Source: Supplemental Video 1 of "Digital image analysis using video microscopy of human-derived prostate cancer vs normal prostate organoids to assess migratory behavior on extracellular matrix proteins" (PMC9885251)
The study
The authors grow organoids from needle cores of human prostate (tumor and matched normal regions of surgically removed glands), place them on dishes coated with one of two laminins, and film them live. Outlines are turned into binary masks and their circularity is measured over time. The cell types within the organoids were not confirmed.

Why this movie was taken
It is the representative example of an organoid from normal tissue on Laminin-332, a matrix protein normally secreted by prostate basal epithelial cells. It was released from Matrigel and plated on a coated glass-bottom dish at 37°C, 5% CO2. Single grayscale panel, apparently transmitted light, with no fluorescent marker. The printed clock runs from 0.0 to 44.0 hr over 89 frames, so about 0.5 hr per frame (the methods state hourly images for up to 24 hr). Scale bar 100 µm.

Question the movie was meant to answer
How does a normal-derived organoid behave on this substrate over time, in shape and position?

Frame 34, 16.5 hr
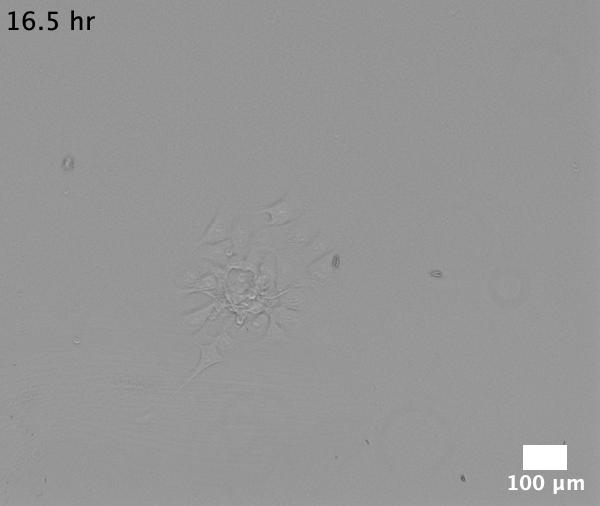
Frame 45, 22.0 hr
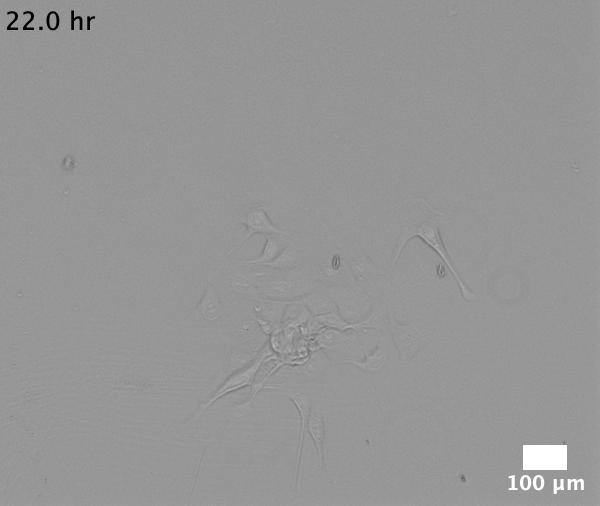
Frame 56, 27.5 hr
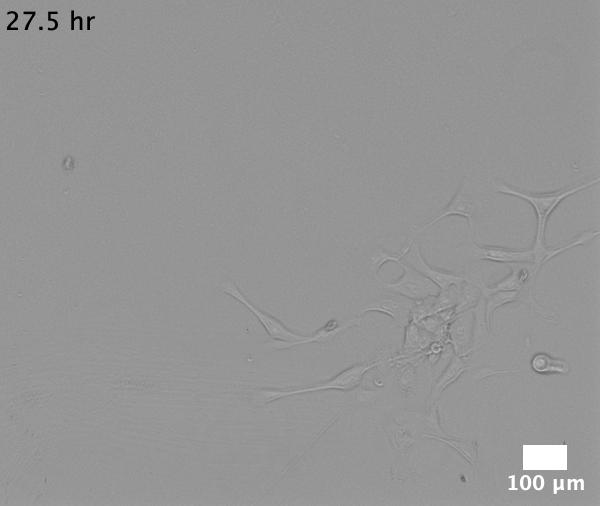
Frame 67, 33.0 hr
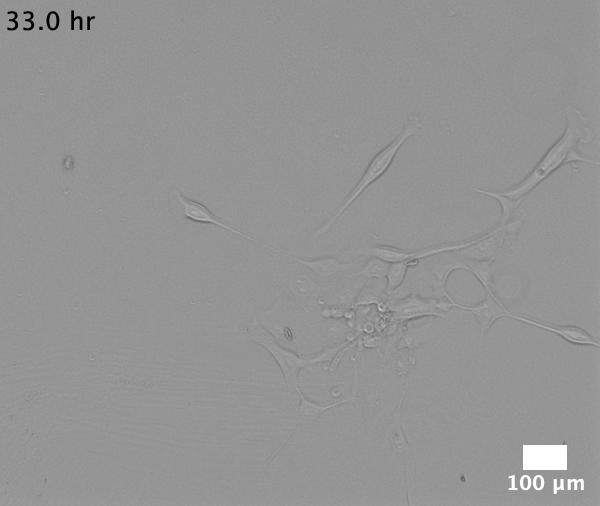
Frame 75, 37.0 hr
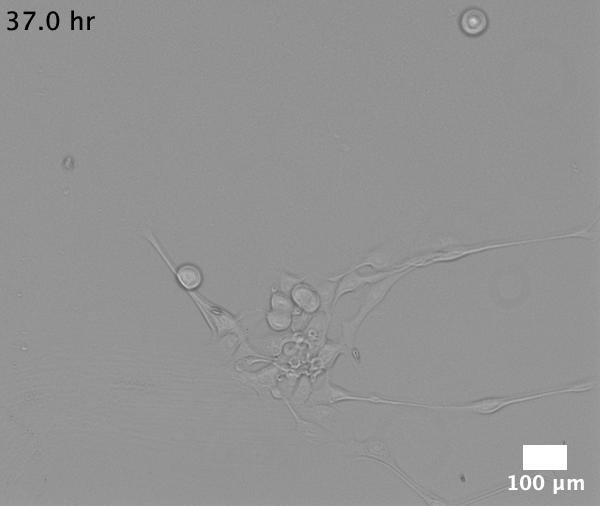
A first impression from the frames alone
Two cell forms coexist, so the far-ranging network may include stromal or EMT-like cells. Seen: after spreading, some cells are long, refractile, multipolar and linked by thin processes, while others near the core are very flat, with faint round centres. Both forms are visible around 33-40 hr. Inference: these may be different lineages, such as stromal cells with basal epithelium, or one cell type under different tension or in a partial epithelial-mesenchymal state. The background says identity was not confirmed. If the movers are stromal, the movie says less about normal epithelial behaviour on laminin-332. Some cells change shape, so a pure lineage split is not established.

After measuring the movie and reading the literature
Cells leaving prostate organoid show two shapes
Cells crawling out of one normal prostate organoid look either bright and elongated or faint and flat; a few hand-followed cells changed their look within hours, but the film cannot show whether the two forms are different cell types.

The tests that would settle the interpretation are missing: there are no lineage markers on this outgrowth, and none of the five cells I followed was traced from the flat patch into the distant network (0 of 5). What follows is therefore mainly about what is seen.

Once this normal-derived organoid has spread on laminin-332, both appearances are there. Elongated or three-armed cells with strong edges range across the field, while very flat cells show little more than a pale nuclear disc. At hand-placed sites contrast averages 3.7 for flat (n=23), 9.5 for elongated (n=18) and 1.15 for empty substrate (n=24), with overlapping ranges. The field is stable to 0.7 px and evenly lit, so focus or lighting does not explain it.

Are they two classes? The evidence is split. Automated contrast prefers two or three components to one, which goes against a simple continuum, but the peaks include cell processes. Dim peaks are not concentrated near the core, which goes against the first reader's placement.

Following single cells, four of five changed between low and high contrast, but in different ways. One leader went from spindle to flat and back to tapered, with probable identity. One flat cell became refractile just before an apparent division. Two patch cells thickened, rounded and flattened again. The fifth, detached, varied in length but never became flat. So a spindle-flat switch outside division rests on one cell of five. The first emigrant is already a spindle at frame 28, and the flat patch lasts about 10 h; both leave room for separate populations.

By eye, four of five other movies also have some elongated cells beside flat ones, including both movies of RWPE-1, an epithelial line. Spindle shape therefore does not require stroma. The far-ranging network is in one of six movies.

The paper states that identity was unconfirmed and plots circularity only. Its supplement says each organoid had E-cadherin and CD49f, but shows one tumour organoid before outgrowth. Published organoids contain several epithelial states including a vimentin-expressing one; prostate cancer clones yield both shapes; keratinocytes at colony edges hold vimentin.

I put one plastic epithelial population at about 55%, two epithelial states at 28% and stromal movers at 15%. Cause and mechanism are untested. Staining at the end point, with tracing, would decide. Lengths and speeds carry a caveat: rounded objects measure 55 um by the printed bar, which may be wrong (inference).

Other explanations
1. Two epithelial states or lineages (motile basal or mesenchymal-like cells plus flat luminal, club, hillock-like or aged cells), about 28%. For: persistent flat patch, one cell never flat, multi-component contrast; published prostate organoids hold several epithelial types and a VIM/LAMC2/MMP1/KLK7 population. Against: overlapping ranges and 1 of 5 probable spindle-flat switch.
2. Stromal fibroblasts or smooth muscle as the movers, about 15%. For: fibroblast-like look, needle-core source, an early spindle emigrant, no lineage test here. Against: E-cadherin/CD49f statement and spindle cells in an epithelial line; neither excludes a few stromal cells in this organoid.
3. Focus or contrast artefact only, about 2%. Against: both forms lie in the same frames with stable field and lighting.
4. Division or death explains some round bright cells (round at 39, doublet at 40; persistent ball, frames 75-89) but not the spindles.

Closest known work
Nearest opened: PMC8748675. scRNA-seq of organoids from prostatectomies finds basal, club, hillock, cycling and a VIM/LAMC2/MMP1/KLK7 'mesenchymal stem cell' population, listed among the epithelial types. Same: mixed states in patient prostate organoids. Differs: cancer samples, no live imaging, no laminin outgrowth.
PMC5240554 (opened): clones of a prostate cancer line yield E-cadherin+ colonies and spindle vimentin+ cells, and clonality excludes stromal contamination. Differs: tumour line, stained.
PMC4829867 (opened): basal keratinocytes at colony edges hold vimentin with KRT14. Differs: skin.
PMC6356648 (abstract only): pancreatic cancer-associated fibroblasts and laminin-332.
PMC2570216 (abstract only): integrin alpha6 in prostate cancer; no cell forms.
Left as new: only a live view, in one normal-derived organoid, of the two appearances side by side.

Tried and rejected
Automated contrast detection failed twice: the core finder locked on a speck at the scale bar and the noise threshold was contaminated; repaired in a check. In a check, restricted to bright peaks, contrast did not vary with distance (rho 0.09, 0.01, -0.19). Automatic outlines merged with the core for the leader and flat patch cells, so only contrast is quoted for them. High-gain sheets saturated. The near-core rule for flat cells was not supported. Full tracking was not done: free cells move about a cell length between half-hour frames. Literature searches found no direct match for prostate laminin-332 outgrowth with lineage markers.

